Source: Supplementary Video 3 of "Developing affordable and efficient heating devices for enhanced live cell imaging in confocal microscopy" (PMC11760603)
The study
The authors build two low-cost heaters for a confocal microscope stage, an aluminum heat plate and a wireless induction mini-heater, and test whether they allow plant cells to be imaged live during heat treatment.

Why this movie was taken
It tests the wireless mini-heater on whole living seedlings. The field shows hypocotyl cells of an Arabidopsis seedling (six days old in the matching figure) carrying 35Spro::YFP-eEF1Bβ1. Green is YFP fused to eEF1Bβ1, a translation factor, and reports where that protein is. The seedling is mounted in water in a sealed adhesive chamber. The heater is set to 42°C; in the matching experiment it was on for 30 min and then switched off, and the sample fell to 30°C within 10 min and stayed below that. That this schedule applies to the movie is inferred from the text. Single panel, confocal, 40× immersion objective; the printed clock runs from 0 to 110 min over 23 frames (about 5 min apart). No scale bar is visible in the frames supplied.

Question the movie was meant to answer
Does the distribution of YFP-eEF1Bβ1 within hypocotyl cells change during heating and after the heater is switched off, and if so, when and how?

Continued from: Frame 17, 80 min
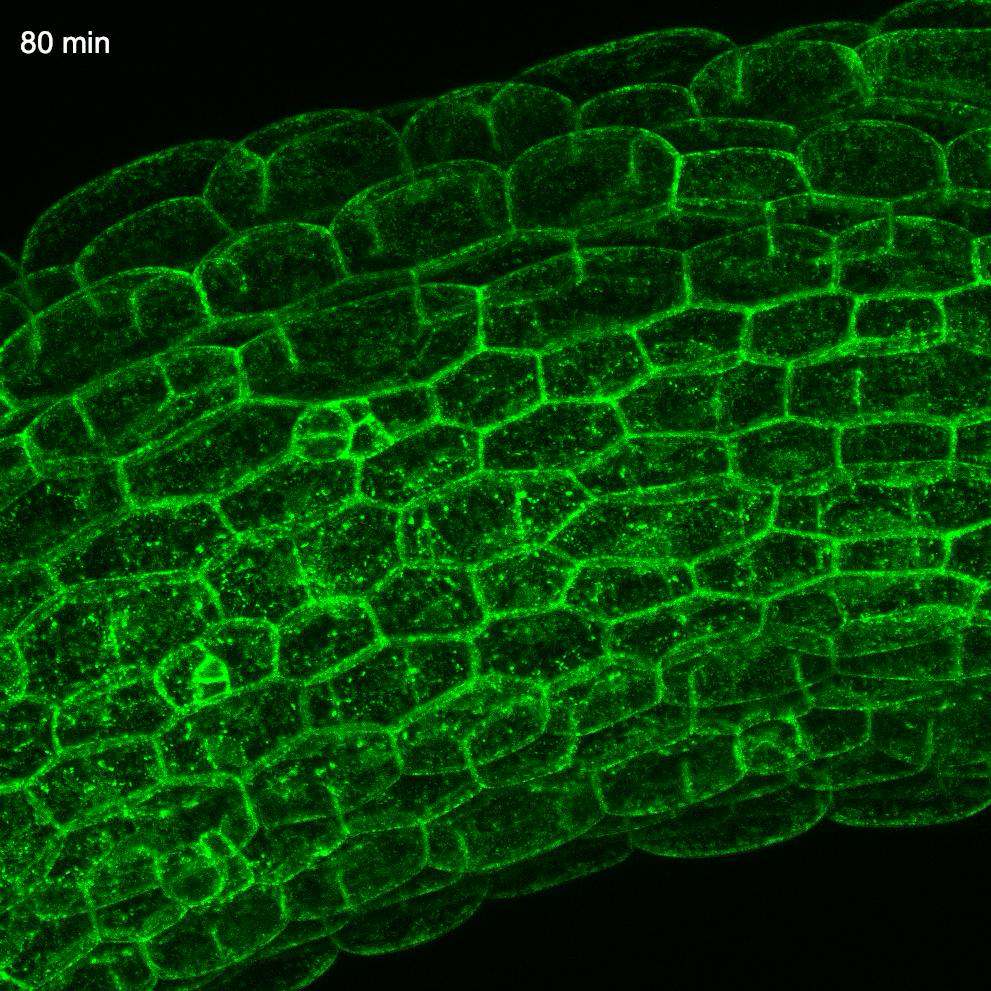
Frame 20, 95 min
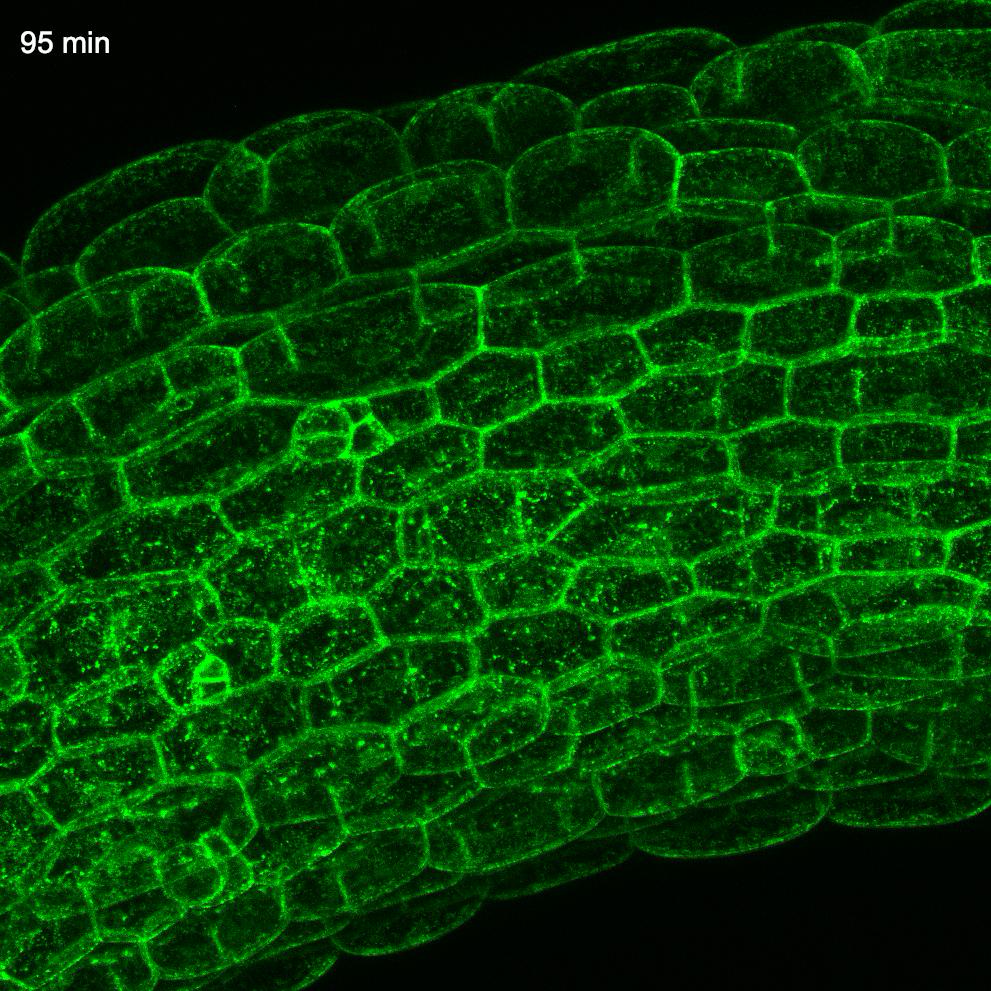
The epidermal cells still hold YFP-eEF1Bβ1 in granules, with no clear net dissolution between 80 and 95 min. Most of the 80-min foci (about 83%) are found again at the same sites, and the darker cytoplasm between them does not regain its smooth signal. Foci match less well than in the previous intervals because the image changes in a single step between 90 and 95 min. Some cells farther along the hypocotyl then look more dotted and others dimmer, which a small focus shift explains better than a new burst of condensation.

The upper-flank cells show no strands re-forming, so my low-energy guess stays open.

On the inferred schedule, the tissue has now been below 30°C for about 55 min. Cooling therefore seems insufficient to reverse condensation promptly, which fits slow, chaperone-limited clearance, stable heat aggregates or continuing stress in the chamber.

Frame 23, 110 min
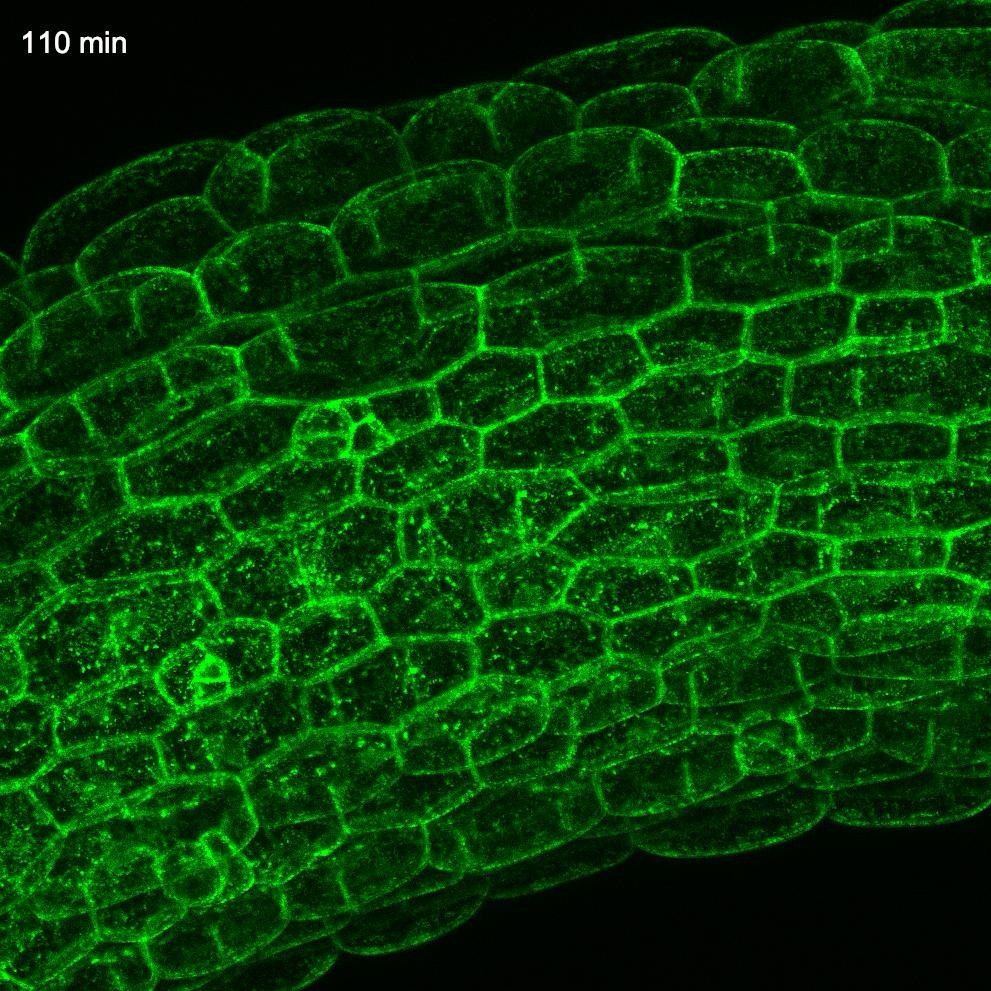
The epidermal cells end the movie with YFP-eEF1Bβ1 still condensed. From 95 to 110 min, about 90% of foci stay in place, and the cytoplasm between them does not refill. The lower flank shows no net brightening.

Over the whole movie, the response is lopsided: foci appear within 5 min, multiply and brighten until about 25 min, then persist. About nine in ten of the 35-min foci are still in place at 110 min, and their number is down by less than a tenth. On the inferred schedule, the tissue has been below 30°C for about 70 min, so the condensates do not dissolve promptly on cooling. That alone is not abnormal: UBP1b stress granules in Arabidopsis remain visible 3 h into recovery (PMC4911357). Slow, chaperone-limited clearance and stable heat aggregates both remain possible, as does failed recovery in injured or energy-poor cells. If the heater actually stayed on longer, persistence would need no special explanation.

Intact borders argue against lysis but do not prove viability. An RNA marker, or cycloheximide, which traps mRNAs on ribosomes, could help separate stress granules from aggregates.

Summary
Hypocotyl epidermal cells use eEF1Bβ1 to help recharge eEF1A, which delivers aminoacyl-tRNAs to ribosomes. At 0 min, YFP-eEF1Bβ1 fills the thin cytoplasm around each vacuole and forms a smooth network over the cell faces. By 5 min, this network breaks up and small foci appear; their number roughly doubles by 10 min. Total signal stays level while they form, so existing protein condenses locally. Foci multiply and brighten until about 25 min, then persist to 110 min; about nine in ten of the 35-min foci are still in place at the end.

In other work, severe heat blocks translation initiation, and mRNPs released from ribosomes form stress granules. In yeast, an eEF1B subunit joins such heat-induced foci (PMC3581570). These foci fit that picture, but heat-aggregated protein fits too. Strong cell borders suggest that much of the protein stays outside resolvable foci, some perhaps at the plasma membrane (PMC3260303). If the heater went off at 30 min, cooling did not visibly reverse condensation within the next 80 min. Slow, chaperone-limited clearance, stable aggregates or failed recovery could explain this; Arabidopsis UBP1b granules also remain visible 3 h into recovery (PMC4911357). Intact outlines argue against lysis but do not prove viability.

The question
The movie answers this partly. YFP-eEF1Bβ1 clearly redistributes early: smooth network at 0 min, first foci at 5 min, abundant foci at 10 min and a plateau from about 25 min. After that I saw no clear dissolution or return of the smooth network; a drop of less than a tenth in detected foci from 35 to 110 min is within the frame-to-frame scatter. The part after heating is less certain, because the switch-off time is inferred and no temperature is shown. The study's protoplast movie, with the same protein and heater, shows foci by 2 min and crowding by 4 min, so the response does not depend on seedling mounting. Neither movie has an unheated control, so heat is the likely cause but imaging stress is not excluded. A 35S-driven fusion of this protein has also formed dots after plasmolysis (PMC3260303), though no plasmolysis is evident here. The movie cannot tell stress granules from aggregates.

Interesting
1. The cells lose their fine cytoplasmic network by 10 min, and most foci hold their sites from then on. Streaming may have stopped through actin damage or low ATP, or foci may be anchored. In the study's 36°C hypocotyl movie of another fusion, nuclei still move between 5-min frames, so repeated imaging need not freeze such cells; the heater and line differ, however. I am confident of the persistence, but not of its cause. Imaging an actin marker and an ATP sensor every few seconds would test this.

2. The bright stomatal-lineage pair shows no clear foci while its large neighbours fill with them. Small, dense cells may resist condensation or resume translation sooner, but bright cytoplasm could mask foci. My confidence is low. Higher-resolution stacks with a stress-granule marker such as RBP47, plus a translation assay, would test it.

3. The flank cells develop mostly fine dots and few large foci, even at 110 min. Cells may differ in heat dose, expression or response, though depth and focus are equally plausible. My confidence is low. Turning the seedling, imaging full stacks and mapping local temperature would separate these.

